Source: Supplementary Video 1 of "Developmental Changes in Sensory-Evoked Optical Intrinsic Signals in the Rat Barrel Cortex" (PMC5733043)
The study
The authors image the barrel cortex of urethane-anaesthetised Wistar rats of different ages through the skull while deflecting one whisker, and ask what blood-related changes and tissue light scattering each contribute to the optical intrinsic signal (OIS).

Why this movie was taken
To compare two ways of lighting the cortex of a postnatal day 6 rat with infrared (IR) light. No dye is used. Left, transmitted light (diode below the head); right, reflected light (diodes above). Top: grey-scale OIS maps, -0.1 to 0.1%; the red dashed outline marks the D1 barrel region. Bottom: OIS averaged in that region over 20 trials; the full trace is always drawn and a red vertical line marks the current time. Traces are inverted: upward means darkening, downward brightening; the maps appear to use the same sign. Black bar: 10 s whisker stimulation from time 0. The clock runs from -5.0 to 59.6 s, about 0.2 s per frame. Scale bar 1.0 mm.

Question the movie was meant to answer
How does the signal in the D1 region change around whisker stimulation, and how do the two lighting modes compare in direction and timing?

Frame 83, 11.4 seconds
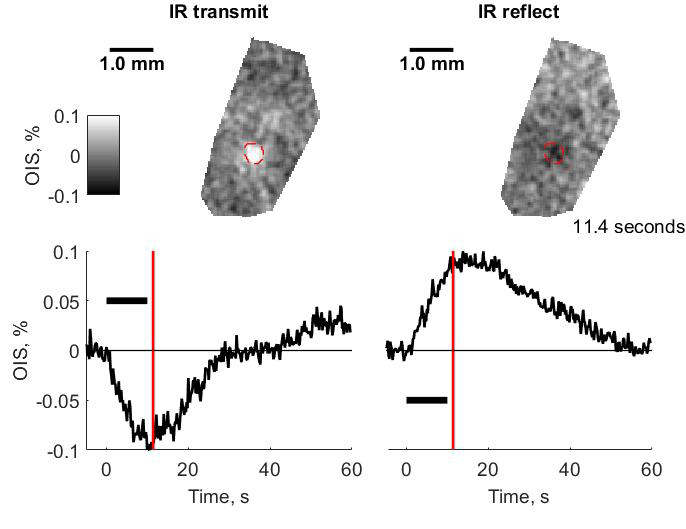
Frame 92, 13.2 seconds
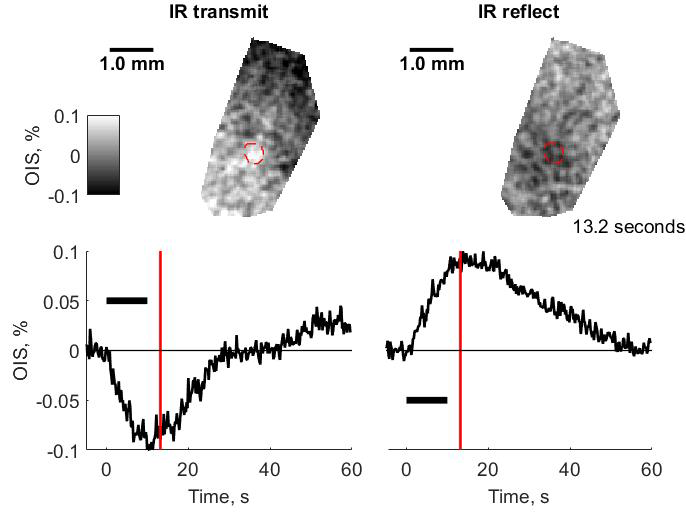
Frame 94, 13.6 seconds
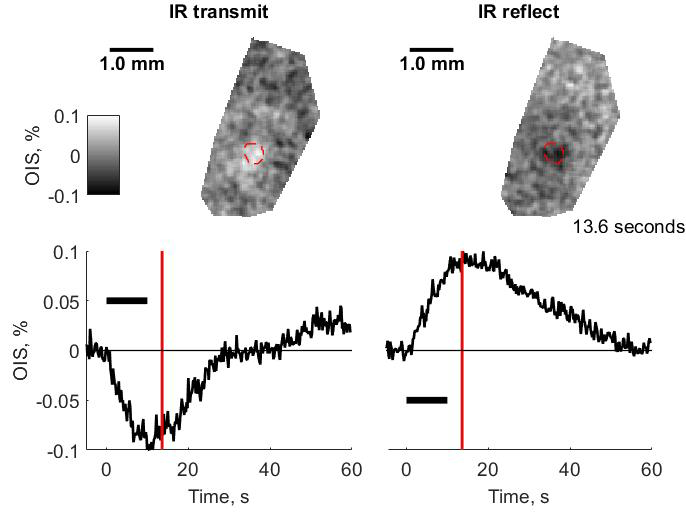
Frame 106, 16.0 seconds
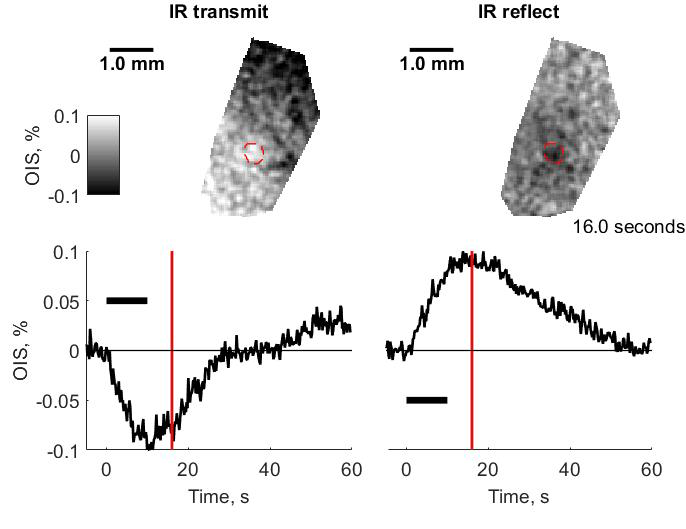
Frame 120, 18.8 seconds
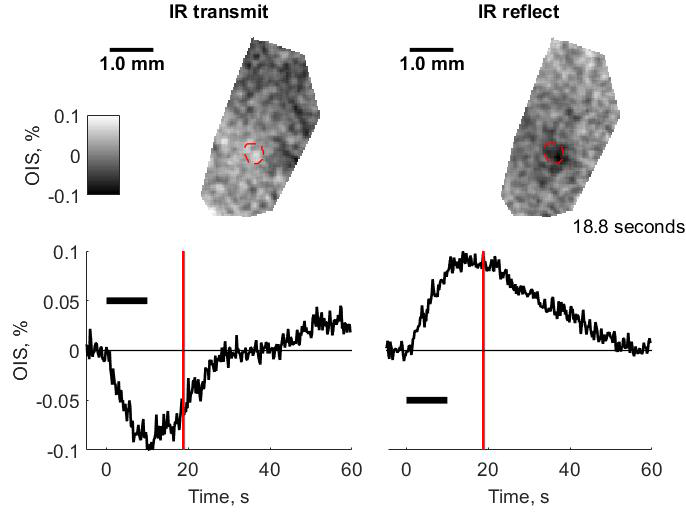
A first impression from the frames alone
Splitting the traces into a shared and an opposed part gives a late darkening that peaks near 28 s and an opposed part that reverses late. Both inverted traces can be split into a half-sum (darkening common to both modes) and a half-difference (opposite change). Approximate readings (transmission, reflection) are: 10 s, -0.09 and 0.08; 18.8 s, -0.06 and 0.09; 24 s, -0.03 and 0.075; 28 s, 0 and 0.06; 40 s, 0 and 0.035; 50 s, 0.025 and 0.01; 58.6 s, 0.03 and 0 (all %). The shared part is near zero at 10 s, largest near 28 s (about 0.03%), and then stays near 0.015-0.02% to the end. The opposed part falls from about 0.085%, crosses zero near 48 s and ends slightly reversed. If the gains of the two modes are similar, this is an early scattering fall, a slow absorption rise that starts mainly after the stimulus, and a late scattering level slightly above rest. Zero reflection therefore does not exclude cell shrinkage or a wider extracellular space, because leftover absorption could hide it. That qualifies my notes' conclusion. Sampling depth or drift could imitate the result, and about half of the late transmission shift is shared with nearby tissue.

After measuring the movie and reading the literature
Late blood signal may explain mismatched light recovery
In one newborn rat, light passing through the whisker cortex and light reflected from it recover at different speeds, as expected if the delayed rise in blood that the authors already report adds a slow darkening to both, while the further idea that tissue scattering finally overshoots did not hold up at a second active spot.

The claim rests on one rat and one averaged movie, and the decisive tests (no-stimulus trials, haemoglobin imaging in this animal, single trials, path lengths for each mode) cannot be run here.

When one whisker of this six-day-old rat is stimulated, its barrel passes more infrared light and reflects less, the signature of reduced scattering. If scattering were the whole story, both signals should recover together. They do not: at 28-30 s transmission is back at zero (-0.003%) while reflection is still 0.059% darker.

The first reader's split is arithmetically right. The shared darkening is slightly negative during the stimulus, peaks at 29 s at about 0.028% and settles near 0.015%; the opposed part falls from 0.084%, crosses zero at 47 s and ends at -0.013%. A second active spot, A1, gives a check inside the same movie. After removing its local surround, shared darkening appears at 2 of 2 spots at 27-31 s (D1 0.010%, A1 0.014%). But A1's raw peak is at 19 s, and 7 of 33 other discs also reach 0.02%, so part of the signal is regional.

Blood is the best inference for the shared part. The paper's three-colour decomposition puts the haemoglobin peak near 30 s, and my prediction from it is about 0.017% against 0.027% seen, with similar shape. That checks the paper's main conclusion and is not a new one. Slice work (PMC6435742) already used the sign across lighting modes to separate scattering from absorption. What remains unsaid in print, as far as I found, is the recovery mismatch, which Fig. 4B plots while the text says the dynamics closely matched.

The late reversal did not hold up. It is about 1.7 standard errors (SDs read), appears at 1 of 2 active spots, and 13 of 33 other discs reach the same late level. The group scattering curve is still positive at 54 s. The apparent focal reversal in the maps comes from mean subtraction.

The split itself has a visible weakness. Vessel-like streaks darken 0.136% in transmission and almost nothing in reflection: a half-sum there reports shared absorption although only one mode changed. The paper's scattering curve also matches reflection alone better than the half-difference (r 0.98 against 0.93). The size of the absorption part is therefore uncertain, although its peak time is stable for weights of 0.7-1.3.

The caution that zero reflection does not prove scattering has returned to rest is sound logic, but this movie does not show that it matters biologically.

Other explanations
1) Different gain or sampling depth in the two modes, with little late absorption (about 15%). Weighting reflection 0.7-1.3 keeps the S peak at 29.2 s but moves onset from 19 to 9 s; 0.5 moves the maximum to 52 s and 1.5-2 to 21 s. Gain alone cannot put T at zero while R is 0.059; depth-dependent kinetics could. Untested.
2) Regional drift or surrounding hyperaemia. Adds to S (7 of 33 other discs reach 0.02) and is the leading explanation of the late reversal: 13 of 33 other discs have late D of -0.012 or lower, and A1 does not reverse. As main cause of the 20-40 s S: about 10%; of the late reversal: about 75%.
3) Vessel-like streaks. They darken 0.136% in transmission at 20-24 s but -0.003% in reflection, so their half-sum is not truly shared. If they are vessels, absorption is weighted very differently in the two modes, against equal gain. Streaks selected on transmission, so that amplitude is biased upward; identity and motion untested. Not the whole effect: with them masked from the surround and with no overlap with either disc, local S remains at D1 and A1.
4) Display artefact: mean subtraction creates the focal late reversal in the maps, not in the traces.
5) Genuine late scattering overshoot: group scattering is still positive, about 0.015 of a 0.06 peak, at 54 s (Fig. 8D); A1 shows none.

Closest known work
PMC5733043 (source, opened) is nearest: same animal and traces, same early-scattering and late-blood conclusion, reached by wavelength instead of lighting mode. Its group scattering stays positive.
PMC6435742 (opened, passages): slices in epileptiform activity; fast component changing sign between transmission and reflection assigned to scattering, slow same-sign component to absorption. Same logic; blood-free, in vitro, split by time filter.
PMC8099888 (opened, passages): same lab, neonatal barrel cortex, Green/Red reflection plus IR transmission decomposed into scattering and haemoglobin; anaesthesia doses. No half-sum or late reversal in passages read.
PMC4701020 and PMC6387909 (not opened): haemoglobin plus scattering in rat SI; later, weaker neonatal blood responses.
Left as new: only a two-mode cross-check of the paper's own timing in one rat, and the unremarked recovery mismatch.

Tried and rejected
- Late focal D1 reversal in raw maps: rejected as evidence; mean subtraction also makes it, sign-reversed, before the stimulus.
- A1 as a replicate: shared part repeats locally, late reversal does not.
- Saturation: at most 3.5% of D1 pixels in any frame near the grey limits.
- Gain mismatch alone for the late D sign: crossing stays at 45.6-50.4 s for transmission gains 0.5-2, so gain does not explain it; noise and regional shift do better.
- Streaks as the whole of S: not supported, though their time course partly resembles D1 S (r=0.70).
- D as the better scattering trace: not supported; the paper's scattering curve matches R alone (r=0.98) better than D (r=0.93).
- First digitising script failed, redone.
- Search for late scattering overshoot: no match in listed abstracts.

